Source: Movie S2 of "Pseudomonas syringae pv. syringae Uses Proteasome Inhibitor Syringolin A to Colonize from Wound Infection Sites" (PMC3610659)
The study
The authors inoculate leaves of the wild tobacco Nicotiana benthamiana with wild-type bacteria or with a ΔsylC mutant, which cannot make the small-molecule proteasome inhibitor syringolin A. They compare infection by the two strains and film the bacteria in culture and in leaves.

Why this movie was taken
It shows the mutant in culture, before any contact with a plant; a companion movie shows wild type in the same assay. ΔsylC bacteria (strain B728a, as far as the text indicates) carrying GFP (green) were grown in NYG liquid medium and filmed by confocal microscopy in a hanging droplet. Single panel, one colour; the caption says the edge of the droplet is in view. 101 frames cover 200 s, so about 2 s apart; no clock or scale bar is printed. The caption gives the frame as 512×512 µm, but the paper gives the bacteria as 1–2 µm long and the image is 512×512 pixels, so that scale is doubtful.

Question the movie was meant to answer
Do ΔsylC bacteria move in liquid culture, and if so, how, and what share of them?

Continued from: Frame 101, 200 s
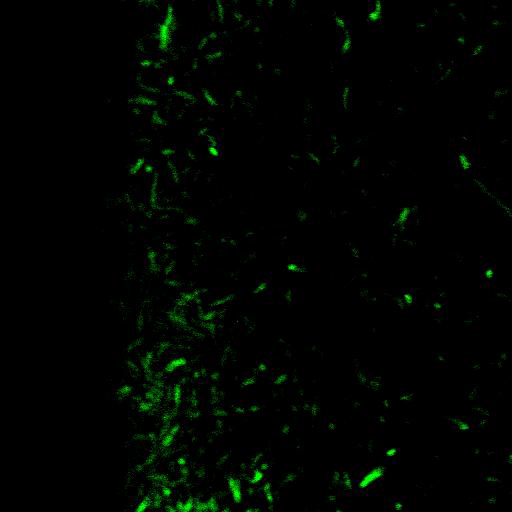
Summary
The ΔsylC bacteria appear to be a mostly swimming population. From other work, *P. syringae* swims with one to five polar flagella (strain DC3000, PMC11813219). Nearly every rod is replaced at a new place and angle at each 2 s step from start to end, without a shared heading, so Brownian motion or simple flow is an unlikely cause. Long wavy traces (18, 74 and 78 s), each gone or absent 2 s away where I could compare, are probably swimmers wobbling as the scan follows them.

Cells stay dense beside the droplet edge throughout, yet members exchange and density shifts. One end roughly doubles its GFP signal between 36 and 58 s, falls to about a third of its peak by 104 s, refills around 150 s and thins again, while the open liquid stays nearly constant. Between 184 and 188 s a crowd shifts along the edge. The outermost cells lie along the boundary more often than chance, weakly but over most of the movie; cells in the open liquid show no preferred direction.

A few compact cells barely move. A long body, tracked from 58 to 94 s, mostly turns or creeps; similar bodies at 38, 124–140, 166–178 and 190–200 s may or may not be the same one.

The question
The movie answers the question largely. ΔsylC cells move in culture, and independent, directionless replacement of neighbours suggests active swimming, probably flagellar. The 28–30, 38–40 and 198–200 s pairs show the replacement, and the zigzag trace at 18 s offers the best glimpse of a swimming path. Flagella are not visible, and individual runs, reversals and speeds cannot be followed at 2 s intervals with a doubtful scale.

Most cells seem motile. In the open liquid about 5–8% of cells are found again within 1–1.5 body lengths after 2 s beyond chance. That is a rough lower bound on the slow share, because slow cells also drift and leave focus. Static ΔsylC cells in a leaf at 24 h (Movie S6), judged the same way, are found again in at least 80% of cases. Wild type in the companion droplet (Movie S1) is also replaced almost as fast as chance, so no gross motility defect is evident. That droplet is denser and speeds are unresolved, so subtle differences remain open. Syringolin A is evidently not required for movement here.

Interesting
1. The edge accumulation renews its members instead of sticking, and its outer cells tend to lie along the boundary. Boundary trapping, oxygen-seeking or evaporation-driven flow could maintain it. The turnover is fairly certain, the weak alignment is measured, the cause is not known. Test: compare sealed or nitrogen-flushed droplets, chemotaxis and flagellar mutants, and tracer beads.

2. A body about four to five times longer than a typical rod persists as one unit (58–94 s), turning more than it travels. Some of its turns (over 40° in 2 s) look too large for Brownian motion, and a similar body slides back and forth along its axis at 124–140 s, so stirring, flow or poorly coordinated flagella are likely. It could be an undivided filament or a chain of unseparated cells. I am fairly sure it is one unit, unsure of its structure. Test: membrane and DNA stains, flagellar staining, and its frequency in wild type.

3. Slow cells sit among swimmers. They could be damaged cells, clumps, paused swimmers or a non-flagellated subpopulation; variable flagellar expression is known in other bacteria. That some exist is fairly certain, their nature is not. Test: fast three-dimensional tracking with viability and flagellin staining.

